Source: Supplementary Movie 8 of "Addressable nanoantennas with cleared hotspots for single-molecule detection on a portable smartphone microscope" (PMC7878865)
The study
The authors build nanoantennas (NACHOS) from a DNA origami scaffold holding two 100 nm silver nanoparticles, with the gap between them (the hotspot) left free for an assay. They test them on a confocal microscope and on a portable smartphone microscope with a cheap low-NA lens (0.25).

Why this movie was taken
It is one of three movies of the sandwich assay in human blood serum. There are no cells. NACHOS fixed on a coverslip carry three capture strands in the hotspot. They were incubated for 2 h at 37 °C in heat-inactivated serum spiked with 2 nM target DNA (34 nt, from the OXA-48 resistance gene of Klebsiella pneumoniae) and 6 nM imager strand labelled with Alexa Fluor 647, then washed and sealed in a photostabilising buffer. Single greyscale panel: brightness is red-channel light under 638 nm laser illumination, recorded by the phone's monochrome camera. Optical resolution is about 1.2 µm. No clock or scale bar; the frame interval of this file is unsure, and many frames are repeats.

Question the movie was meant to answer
What signal does the assay give on the phone camera after serum incubation, and how does each signal behave during illumination?

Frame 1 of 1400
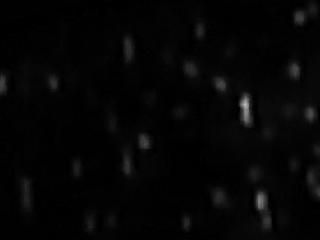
Each NACHOS is a DNA origami scaffold that holds two 100 nm silver nanoparticles around three capture strands. A 34-nt OXA-48 target hybridises partly to a capture strand and partly to an Alexa Fluor 647 imager, so the dye is held in the hotspot only if the target bridges the two. There the silver pair concentrates the 638 nm excitation and speeds up the dye's emission, which is what should let a low-NA phone lens detect so few dyes. Binding took place during the 2 h in serum and the excess was washed away, so the movie probes how the finished sandwiches emit until their dyes blink or bleach.

At the start, some two dozen separate sites are emitting over a dark field, which fits sandwiches that survived serum, with little free imager or serum fluorescence left. Brightness differs widely between sites, probably mainly because gap geometry and the dye's place and orientation in it set the enhancement. Imager number should add less: in this antenna design more than 70% of structures captured a single target (PMC12510279). The elongated signals could be unresolved neighbours or optical smear, since each NACHOS is far smaller than the 1.2 µm resolution. One frame cannot count dyes or exclude nonspecific sticking, and empty antennas stay unseen. Stepwise loss of signal would support a few dyes per hotspot.

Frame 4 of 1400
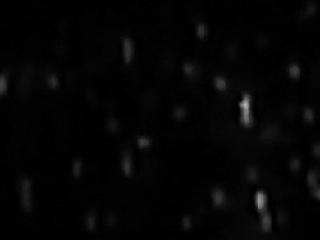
One hotspot has gone dark while its neighbours keep emitting. The fairly bright site in the top right corner drops to background within three frames, yet the dimmer site beside it and nearly all the others stay lit, so a change in laser power or focus cannot explain the loss. Its Alexa Fluor 647 has probably either bleached irreversibly or entered a long dark state; a return of emission at the same place would show blinking. Loss of the imager or the whole antenna is possible but less likely after washing.

A full drop this fast fits a hotspot with a single emitting dye, though the interval could hide two quick steps. If it was one dye, a site this bright would mean that brightness alone does not count imagers. The two brightest sources hold steady. A site near the right edge and a few very faint ones look weaker, but too slightly to call steps.

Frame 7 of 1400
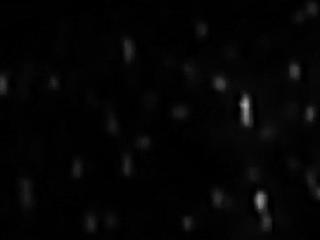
Individual hotspots are switching independently, some losing emission while others regain a little. By frame 7 one site at the right edge goes dark and another just inward of it falls to about half. A site in the upper centre also drops, and the fairly bright antenna left of centre is down to less than half of its first level. Their neighbours and the two brightest sources barely change, so the cause lies in each antenna's Alexa Fluor 647 rather than in the laser. The full loss again fits a last emitting dye turning off. The partial losses could mean that one of several imagers stopped, or that one dye spent part of the exposure dark, though compression can also leave residual light.

In the top right corner, the outer site never went out, and light has returned at the inner one, but only to about a third of its first level. This weakens my earlier reading of that loss as bleaching: either its dye is back for part of the exposure, or a weaker second dye or neighbour has begun to emit. New binding is unlikely after washing. The fresh losses may therefore also be blinks.

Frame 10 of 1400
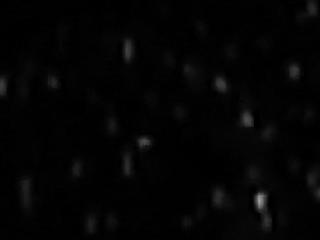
The brightest elongated source has lost about half its length, which suggests it was two neighbouring NACHOS too close for the phone lens to separate. By frame 9 the upper part has fallen almost to background, while the lower part persists as a compact, somewhat dimmer signal. Other elongated sources keep their shape, which argues against a change in focus or general smear. Probably the dye or dyes in the upper hotspot turned off, and the lower signal lost the overlapping light, though it may also have lost a dye of its own.

Elsewhere, a site near the right edge and one in the upper centre drop to traces, and a few others weaken. One hotspot left of centre becomes clearly brighter, perhaps because an Alexa Fluor 647 left a dark state. Gains and losses in the same interval again point to dyes switching independently, with bleaching and blinking still indistinguishable for the new losses.

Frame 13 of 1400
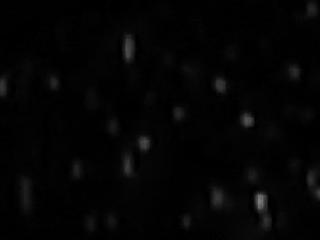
A weak hotspot right of centre shuts off: it was emitting at frame 10 and is near background by 13, while the bright neighbour just above it keeps its level. A loss this local fits the last emitting Alexa Fluor 647 in that gap bleaching or entering a dark state. The upper-centre remnant and a faint site below it weaken further, and the site at the upper right loses some light without going out.

Other antennas gain in the same interval. The site near the centre, dim at frame 10, is more than twice as bright, and the top antenna also brightens. Unbound imager was washed away, so any added light should come from dyes already held there, either leaving a dark state or spending less of the exposure dark. The dim signals in this movie also vary from frame to frame, so one brighter frame near the centre is weak evidence of a switch. Most bright sources hold, so illumination and focus still look stable, and none of these losses can yet be called bleaching.

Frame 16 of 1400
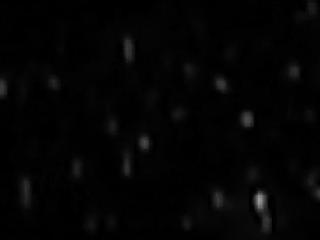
The hotspots mostly hold their states over this interval: no clearly lit antenna goes out and no dark one comes on strongly. The antenna lost right of centre by frame 13 stays dark, and so does the upper half of what was the brightest elongated source, while the compact lower half keeps emitting. Their Alexa Fluor 647 has therefore been silent for several frames, which is still too short to tell a long dark state from bleaching.

The visible changes are small and go in opposite directions. A faint upper-centre antenna is lit weakly again, the brightest source is somewhat brighter, and the upper of the paired sites at the right edge and the site near the centre are dimmer. Swings of this size have appeared at these sites in most intervals, so they could be short blinks within an exposure or just camera and compression noise. They do not establish that a dye has started or stopped. Their opposite signs do not fit a laser or focus drift.

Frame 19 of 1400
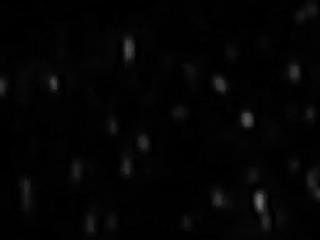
Several antennas emit more strongly, which fits Alexa Fluor 647 leaving reversible dark states or spending less of each exposure dark. The largest gain is at the upper left, where the antenna inward of the left edge nearly doubles. On the right, one antenna above the right-edge pair goes from barely detectable to a distinct weak signal, and another farther up near that edge also brightens. In the top right corner, the inner of the two sites emits more clearly again. With unbound imager washed away, dyes already held in these gaps are the likeliest source, and the first of the right-side sites matches the one just inward of the edge that faded earlier.

Other sites dim without going out: the antenna left of centre loses about a third, the weak upper-centre signal fades slightly, and the brightest source is back near its usual level, a change no larger than its normal variation. The bright site right of centre barely changes, so the illumination still looks stable. Reversible changes explain this interval better than steady bleaching.

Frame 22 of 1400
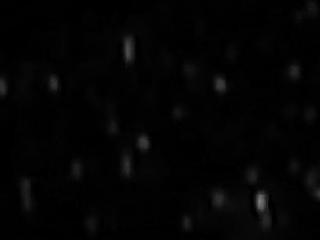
One of the brightest hotspots shuts off completely. The compact antenna right of centre, still strong at frame 19, is at background by frame 21 and stays dark at frame 22. The brightest source below it and the other bright site above it keep emitting, so the laser and focus did not fail. A loss from this level with no visible remnant fits one strongly enhanced Alexa Fluor 647 bleaching or entering a dark state, although two dyes stopping within the interval would look the same. If it was one dye, its antenna must enhance strongly, and a bright spot need not hold more imagers than a dim one. This was the lower half of the elongated source whose upper half went out by frame 9, so two emitters in neighbouring NACHOS have switched off separately.

Near the bottom left, the weaker of two neighbours also goes dark and its partner dims. The inner top-right site weakens again. Clear losses outweigh gains here, but one interval cannot establish bleaching.

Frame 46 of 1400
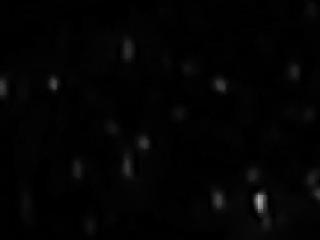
Reversible switching continues, but some hotspots now lose emission for longer. A bottom-centre antenna dims around frame 26, is bright again at 30 and dark from 34 onward. With excess imager washed away, this most simply reports one held Alexa Fluor 647 entering and leaving dark states before stopping. In the top right corner the inner site, weak and unsteady until now, goes fully dark by 37 and does not return in this interval. The site just above the brightest source falls to about half at frame 38 and then recovers, and the upper-left antenna dims before returning brighter by frame 46.

The elongated bottom-left source goes out in two stages: by frame 42 only its lower part emits, and by 46 just a trace remains. That fits at least two emitters, probably in neighbouring unresolved NACHOS. The weak site inward of the right-edge pair brightens, then fades out by frame 42.

The strong antenna lost at frame 21 stays dark in every frame shown here, which makes bleaching more likely, although a long dark state remains possible. The brightest source stays strong, so the laser has not failed.

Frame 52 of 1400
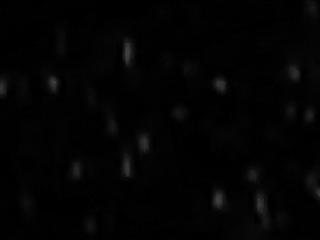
The brightest hotspot loses most of its emission abruptly but does not go out. It is still at full strength at frame 48, then by frame 51 has fallen to about a quarter, the level of an ordinary antenna, and stays there at 52. The bright antenna beside it holds its level, so this is a local loss of Alexa Fluor 647 emission, not a laser failure. The remnant fits at least one further dye in the same gap or in an unresolved neighbour. If a single dye caused this large drop, the dyes there contribute unequally, perhaps because position and orientation in the gap set the enhancement; two or more dyes stopping within the interval is also possible. Bleaching and a long dark state cannot yet be separated.

On the right, above mid-height, two neighbouring weak antennas become clearer by frame 51, while faint signals elsewhere gain at the same moment. Held dyes could be resuming emission, but a rise shared by many faint sites just as the brightest one dies more probably reflects the compression recovering weak detail.

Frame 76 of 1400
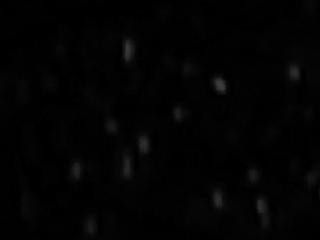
Losses now outweigh gains, and hotspots that had emitted steadily shut down separately rather than fading together. The antenna at the left edge stays lit until frame 64, then is almost dark at 68. The remaining site in the top right corner goes out around 73. The bright antenna inward of the left edge holds through 72 and falls to a trace by 76. Drops like these after a stable period fit the last emitting Alexa Fluor 647 in each gap switching off, though two dyes stopping between sampled frames would look the same. The lower of the right-edge pair dims at 72 and is gone by 76, while its partner keeps emitting weakly.

The two weak antennas above mid-height on the right, which had looked clearer at frame 51, do not keep the gain: the inner is back at its usual faint level by 55, and the outer goes on at a low, variable level. Their rise therefore reports no lasting switch. The bright antenna above the centre right keeps its level, arguing against laser or focus failure. Bleaching is probably adding up, but the newest dark sites have not been followed long enough to exclude long dark states.

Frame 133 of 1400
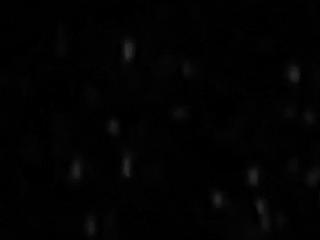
Another very bright hotspot shuts off in one abrupt loss. The antenna above the centre right, which had served as the steady reference for the laser, emits at full strength through frame 123 and is at background by 133. Other antennas hold, so illumination has not failed. No slow fading precedes the loss, which fits a single strongly enhanced Alexa Fluor 647 switching off, though two dyes stopping between sampled frames remains possible. The strong antenna left of centre, just above the elongated one, goes out in the same all-or-none way by frame 79 and stays dark through 133; that is too short a silence to choose between bleaching and a long dark state. Near the bottom, the antenna left of the former brightest source drops by about half at the same time and keeps the lower level, as if one of two dyes had stopped.

The weak antenna above and left of the lost left-of-centre one almost vanishes at frame 95 and is back a few frames later, a brief blink. The bottom-left and near-centre signals vary too little for a switch to be called. The top antenna is now the brightest, and the remaining signal increasingly comes from modest emitters.

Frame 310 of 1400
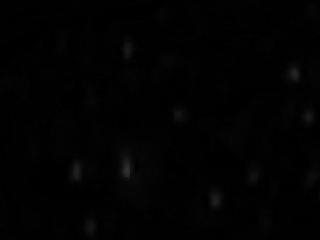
Stepwise losses are thinning the emitters, while reversible switching continues among the survivors. The weak left-of-centre antenna keeps a steady mean level through frame 268 and is dark from 271, a single complete step as expected from one Alexa Fluor 647 stopping. At the slanted bottom-right source, the upper part, which is the remnant of the former brightest hotspot, goes out by 256; its lower tail weakens with it to a trace. Bleaching or a long dark state would explain both. A weak upper-centre antenna goes out earlier, by about 184.

The elongated source left of centre shrinks abruptly to its lower part at about 196 and regains its length by 241, while the lower part hardly changes. This points to at least two emitters, probably in unresolved neighbouring NACHOS, with the Alexa Fluor 647 in the upper one blinking. The top antenna drops to a quarter near 145, returns fully by 154, then steps down to about half near 184 and stays there, as expected if one of several dyes blinks and then stops.

The antenna above the slanted source dims to roughly two thirds of its earlier mean, with a low stretch around 280 to 290. Others hold their level, so an overall loss of laser power is unlikely.

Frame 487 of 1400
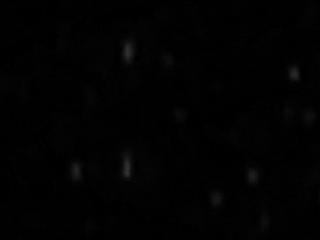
The few remaining emitters still switch in steps, with gains and losses both visible. At the bottom right, only the lower tail of the slanted source emits again, from about frame 331; the upper part, which held the remnant of the former brightest hotspot, stays dark. Two emitters had therefore overlapped there: the Alexa Fluor 647 of the lower one probably sat in a dark state, while bleaching remains likely for the upper one. The top antenna rises within a few frames near 478 to about one and a half times its previous level and holds it, as if a second dye had resumed. The antenna above the slanted source drifts up more gradually from about 370, perhaps because a dye spends less time dark within each exposure.

Losses occur alongside these recoveries. The bottom-left antenna drops between 418 and 433 to a faint remnant, and the weak site at the right edge fades gradually until about 400. The antenna near the centre settles at a lower mean level from about 380. The elongated source keeps both ends lit on average, with only short fluctuations. The newly dark sites may also return, so bleaching remains unproven there.

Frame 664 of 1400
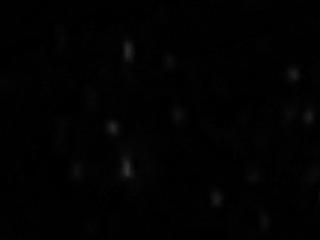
A long-silent hotspot has resumed emission, so some dark sites still hold an intact dye. The weak left-of-centre antenna, dark since 271, comes on within three frames at about 592 and holds its former brightness through 664. It lies at the same place as the antenna lost at 271, and not at that of the strong neighbour lost by 79, which is still dark. With excess imager washed away, an Alexa Fluor 647 already held there has probably left a dark state that lasted some 320 frames, so the loss at 271 was not bleaching. Return to the same level in one step is what a single dye would give.

The left antenna moves the opposite way: near frame 523 it drops to about a third and keeps that level, as expected if one of several dyes stopped. The antenna above the slanted bottom-right source dims and recovers slowly and is dim again at the end, while the slanted source's lower tail stays weak without a clear switch. The top antenna keeps its level, so laser loss is unlikely.

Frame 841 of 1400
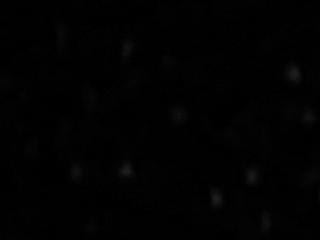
Two antennas lose light in clean steps. The weak left-of-centre hotspot that resumed near frame 592 emits at a steady mean level until 829 and is dark from 832. Its Alexa Fluor 647 has therefore gone from full emission to none again, the same all-or-none behaviour as before, which favours a single dye. Brief dim frames on the way are no larger than its usual frame-to-frame variation. Given its earlier long silence, this loss is no evidence of bleaching.

The top antenna emits strongly through 760, then drops within a few frames to less than half and stays low through 841. Losing one of several dyes, in one gap or an unresolved neighbour, would fit, but so would one dye spending more time dark. The elongated source is down to its lower part at 841, perhaps a momentary pause of its upper emitter, as single frames there vary widely. The antenna above the slanted source varies without a lasting gain, and the left one stays at its reduced level. The upper-right and bottom-centre antennas persist, so the losses are local.

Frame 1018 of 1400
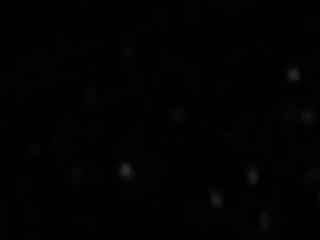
A strong hotspot returns after a very long silence. The left-of-centre antenna just above the elongated source comes on within three frames near 904, is the brightest source in the field until 961, and is at background from 964. It lies where the strong antenna lost by frame 79 had been, a short distance from the weak one that went dark at 832, and regains about the same brightness. One Alexa Fluor 647 has therefore probably spent some 825 frames in a dark state before emitting for about 60 frames; new binding is unlikely after washing. Full emission after such silence means the gap still enhances strongly and the loss at 79 was not bleaching. Whether the new loss is permanent is unknown.

The elongated source beside it keeps its upper part until 919 and is compact from 922 onward, so its upper emitter has stopped in one step while the lower one continues. The antenna above the slanted source dims strongly between about 980 and 1005 and returns by 1012 to 1018. The top and left antennas stay weak. The upper-right and bottom-centre antennas keep emitting, so these switches are local.

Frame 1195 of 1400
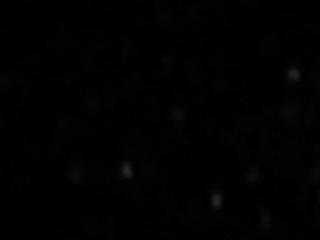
The few surviving hotspots emit at low levels, and two of them lose light in steps. The weak antenna near the right edge holds its level through frame 1147 and is down to a faint remnant by 1150 to 1153, too abrupt for gradual fading, so its last clearly detectable Alexa Fluor 647 has probably bleached or gone dark. The top antenna briefly brightens around 1135, then by 1147 is at a trace. Two losses within about ten frames could be chance, since other antennas keep their level. Meanwhile a faint upper-centre site, silent since about 184, glows weakly from about 1140 to 1190, perhaps because a held dye has left a long dark state.

The antenna above the slanted source dims near 1075, recovers by 1087, stays lit through 1165 and dims again, as expected if one of several dyes blinks or one dye is dark for part of each exposure. At 1077 the upper-right, bottom-centre and slanted sources are weak together and recover by 1107, but a single low frame should not be counted as dye switching.

The strong left-of-centre hotspot stays dark in every sample, making bleaching likelier, although its earlier long silence ended in recovery.

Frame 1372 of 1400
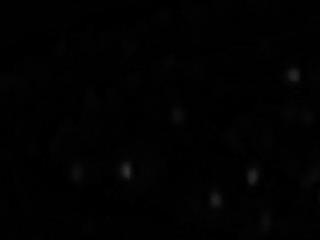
The remaining hotspots mostly hold steady: none of the clear emitters is lost over this interval and only one changes clearly. The antenna above the slanted source is lit at frame 1225, low from about 1240 to 1290, then climbs to near its brightest here at 1372, probably as a held Alexa Fluor 647 spends less time dark within each exposure or a second dye resumes. The slanted source, the lower part of the elongated source, and the bottom-centre, near-centre and upper-right antennas fluctuate from frame to frame around unchanged means.

That steadiness is itself informative. These survivors have kept nearly the same level since about frame 500, without the all-or-none steps that mark the hotspots already lost. Several dyes averaging out could do this, but so could fluorescent serum material or emission from the silver itself, so their light need not report bound target.

The strong left-of-centre hotspot stays dark, which further favours bleaching without proving it. About seven of the initial two dozen sites still emit clearly, none at the early peak brightness. Bleaching has probably removed many dyes, but some silent antennas may hold dyes in long dark states, so a late snapshot would undercount captured targets.

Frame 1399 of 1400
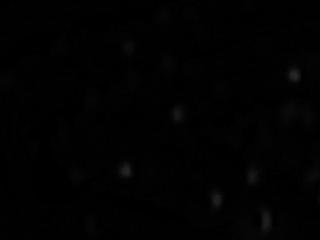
The last emitters show no clear switch, so the movie ends in the state it had already reached. The same handful of sites is lit at 1372 and 1399: upper-right, near-centre, bottom-centre, the lower part of the elongated source, the slanted source and the antenna above it. The slanted source is brightest in the final frame and the antenna above it is dim around 1381 to 1385 and recovers by 1395, so an Alexa Fluor 647 there may be blinking within the exposures. Such single-frame changes are hard to tell from noise, though, and the same is true of the dips at 1395 in the bottom-centre antenna and the elongated source. Their differing timing argues against a shared laser or focus change.

Fainter sites cross in and out of visibility: the left antenna is a trace at 1399, and the faint top one shows in some frames only. A count from one snapshot would therefore depend on the frame chosen, and averaging frames would be safer. The strong left-of-centre hotspot never returns after its last loss, so bleaching remains its likeliest fate, though unproven.

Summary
Each NACHOS holds capture strands between two silver nanoparticles. An OXA-48 target links a capture strand to an Alexa Fluor 647 imager, holding the dye where the silver pair boosts its excitation and emission. Binding took place before the movie, which therefore follows the dyes, not target capture.

About two dozen sites emit at frame 1. The strongest lose their light abruptly: the two halves of the brightest elongated source separately by 9 and 21, another source partly by 51 and its remnant by 256, one left of centre by 79 and one between 127 and 133. Losses outweigh gains up to about frame 310, probably because bleaching accumulates.

Two left-of-centre antennas then return. The weak one is dark from 271, emits at its old level from 592 to 829, then stops. The strong one, lost by 79, returns at the same place and brightness from 904 to 961, then stays dark. About seven sites still emit clearly at 1399; most have held a nearly constant mean level since about frame 500.

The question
The movie answers this partly. After serum incubation the phone camera detects separate signals of very different brightness over a dark background. Under illumination they behave individually: complete abrupt loss (19 to 21, 127 to 133), partial loss (48 to 51), short blinks (95), long silence then recovery (271 to 592, 79 to 904), or persistence to the end. Neighbours rarely change together, so the dyes, not the laser, explain the clear steps. Clean on-off steps support one dye, or a few, at those sites; the same antenna design mostly captured single targets (PMC12510279). Smaller frame-to-frame changes, 20 to 35% at dim sites, cannot be told from noise.

It cannot count dyes in steady sites, prove bleaching or give rates in seconds. Without a target-free serum control, it cannot show that every signal is a specific sandwich.

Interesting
1. Dyes may survive very long dark states, of some 320 and 825 frames. I am confident of both recoveries, since place and brightness match, and less so that one dye is responsible. Complete returns also occur in the paper's single-dye and buffer movies, so serum need not cause them. Varying the redox buffer and laser power, with true timestamps, would test it.

2. Persistent steady sites may not all be sandwiches. By frames 1000 to 1100, 37 to 41% of the starting sites still emit in this and the other two serum movies, about 11% in two buffer sandwich movies and none in one single-dye movie. Serum material on the antennas, silver emission or several dyes per site could explain this; laser power and frame rate may also differ between movies. My confidence is moderate. Serum without target or without imager, with lifetime measurements, would separate these.

3. The strongest emitters stop early: of the nine brightest at the start, eight have lost all or most of their light by 133, though one later returns. Stronger enhancement might drive dyes through more excitation cycles before they bleach, although enhanced emission can also protect them. The weak, steady sites may be another kind of emitter, so confidence is low.

4. Elongated sources lose one end in a single step while the other end continues, as by frame 9, from 196 to 241, and at 922. I am fairly confident that these are unresolved neighbouring antennas, although many signals lengthen along the same axis, which also points to optics. High-NA imaging of the same field would show whether phone counts underestimate captured targets.

